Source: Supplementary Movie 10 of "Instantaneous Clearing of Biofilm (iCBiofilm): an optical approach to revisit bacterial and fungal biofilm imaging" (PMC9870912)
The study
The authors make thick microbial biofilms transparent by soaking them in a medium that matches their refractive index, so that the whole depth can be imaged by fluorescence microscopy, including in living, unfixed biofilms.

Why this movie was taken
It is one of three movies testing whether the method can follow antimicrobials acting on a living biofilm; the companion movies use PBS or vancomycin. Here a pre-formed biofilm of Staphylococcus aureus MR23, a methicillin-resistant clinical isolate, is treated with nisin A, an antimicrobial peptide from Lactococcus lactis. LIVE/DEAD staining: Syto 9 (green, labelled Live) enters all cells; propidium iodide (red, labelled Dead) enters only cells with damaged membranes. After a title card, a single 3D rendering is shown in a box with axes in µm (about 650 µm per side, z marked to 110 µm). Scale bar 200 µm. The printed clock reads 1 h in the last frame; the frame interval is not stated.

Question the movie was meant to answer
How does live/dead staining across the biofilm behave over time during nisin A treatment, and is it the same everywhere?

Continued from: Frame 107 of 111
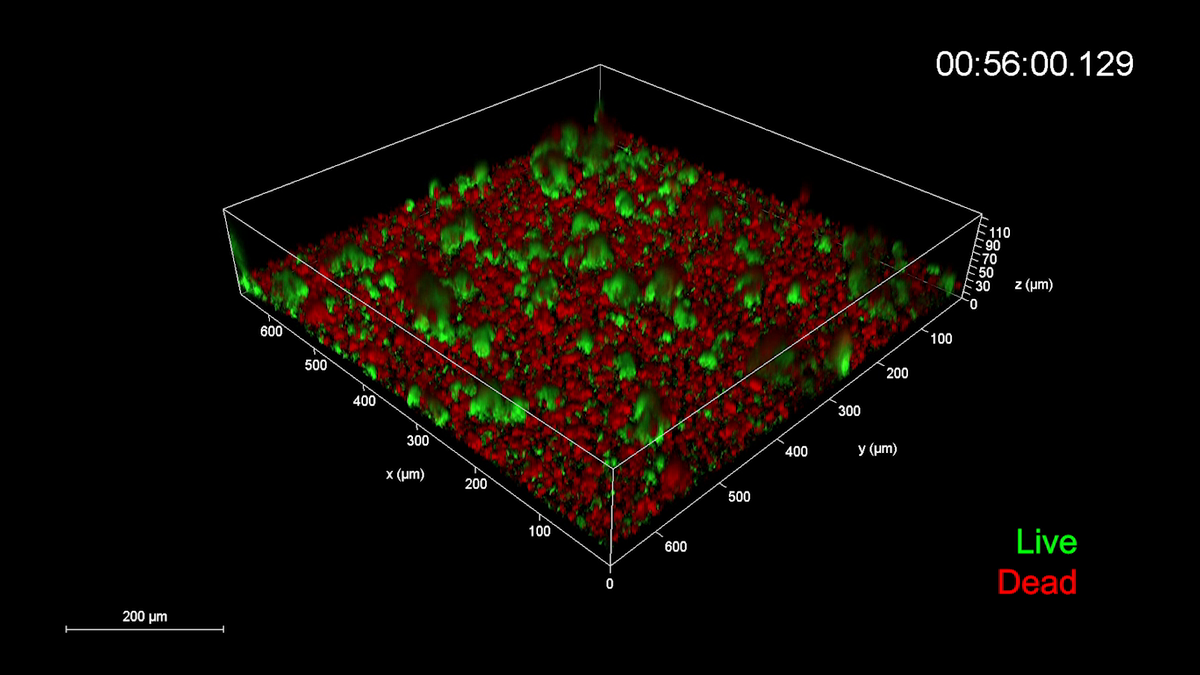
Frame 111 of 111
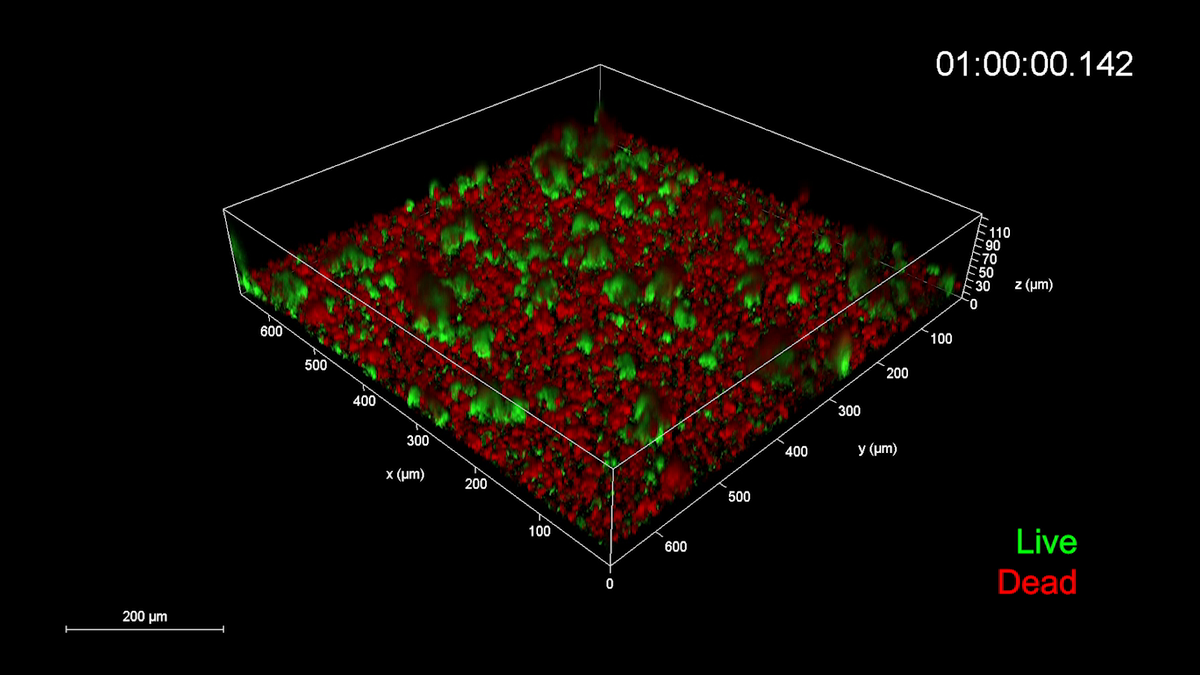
At one hour the MR23 biofilm holds two populations: a lawn almost entirely permeabilised, with Dead signal about 90% of its stained area, and mounds where most visible cells still exclude propidium iodide but are giving way. Over these last four minutes the lawn loses a few more of its Live specks. Mounds lose about another tenth of their Syto 9, again mostly from their upper parts, and the share of their area dominated by Dead signal grows from about a fifth to over a quarter. That is at least as fast as in the preceding minutes, so the decline is not levelling off. PBS mounds do not dim over this interval, so bleaching is unlikely to be the main cause, though quenching by entering propidium iodide may contribute.

So the response is not the same everywhere: the lawn converted mostly within about 20 minutes, whereas mounds resisted and then yielded slowly, mainly from their tops and outer margins. In the largest, a Dead shell now surrounds a Live remnant inside and near the base. Peptide held up or used up within dense clusters could explain this, as could less susceptible cells there; labelled nisin would help separate them. Longer exposure might breach more, and regrowth would be needed to prove survival.

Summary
Nisin A binds lipid II in the staphylococcal membrane and, from other work, forms pores; in MRSA it lowers membrane potential and raises propidium iodide uptake (PMC7283504). Propidium iodide then marks breached cells while Syto 9 fades. At clock zero, the MR23 biofilm is a low lawn studded with mounds, nearly all visibly Live, with sparse Dead specks covering about 3% of the stained area. Dead signal rises clearly from about 4 minutes and forms scattered patches by 8 minutes, a quarter of the stained lawn. The lawn converts fastest between about 4 and 16 minutes, patch by patch with no sweeping front, and Dead becomes dominant there by 20 minutes. From 20 to 44 minutes conversion slows as remaining Live clumps thin. Mounds stay mostly Live much longer, but from about 20–30 minutes some begin to lose Live ground at their margins, and after about 40 minutes most dim and gain Dead signal, first over their upper and outer parts. At one hour the lawn is about 90% Dead, mounds are still largely Live but declining, and most of the structure remains in place. This fits rapid permeabilisation of accessible, susceptible cells and slow inward injury of dense clusters.

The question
Staining shifts from almost all Live to mostly Dead in the lawn, mainly within 20 minutes, and the response is not the same everywhere. Frames 51, 59 and 71 show the lawn's conversion; frames 83 and 95 show its slow tail and the start of mound retreat; frames 107 and 111 show mounds yielding from their tops. The companion movies support attribution to nisin: PBS stays near 2% Dead and vancomycin below 1% for the whole hour. Syto 9 also fades by about a fifth in the first 20 minutes in PBS, so Dead gain is the better measure of killing. The movie answers clearly for timing and unevenness at visible surfaces, but only partly overall: one rendering hides mound interiors, each treatment shows one field, and Live staining does not prove that cells could regrow. Why mounds resist is not answered.

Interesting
First, a few sizeable clusters turn Dead by 8 minutes while similar ones stay Live. One arrived abruptly, already partly Dead, and another Dead mass appeared within a minute, so loose or displaced clusters may lack the protection of anchored mounds. Alternatively cell state, such as expression of VraDE, the nisin-resistance transporter controlled by BraRS (PMC6854852), might differ. The observation is fairly secure; the cause is a guess. Test with a vraDE reporter or mutant imaged alongside propidium iodide, comparing loosened and anchored clusters.

Second, mounds yield late and from their tops and outer margins: between 20 and 60 minutes their visible Live height falls by about half, while PBS mounds do not shrink. This happens in mounds of all heights, and it is still going on at the end. It could mean slow peptide penetration or binding by outer cells and matrix. I am fairly sure of the retreat, less sure of its cause. Test with fluorescent nisin, fresh doses and optical sections through mounds.

Third, permeabilised lawn cells mostly stay in place for the remaining 40 minutes. Dead cells might act as a scaffold or peptide sink for survivors. Retention is clear, its function speculative. Test by DNase or protease treatment, then count regrowing cells.

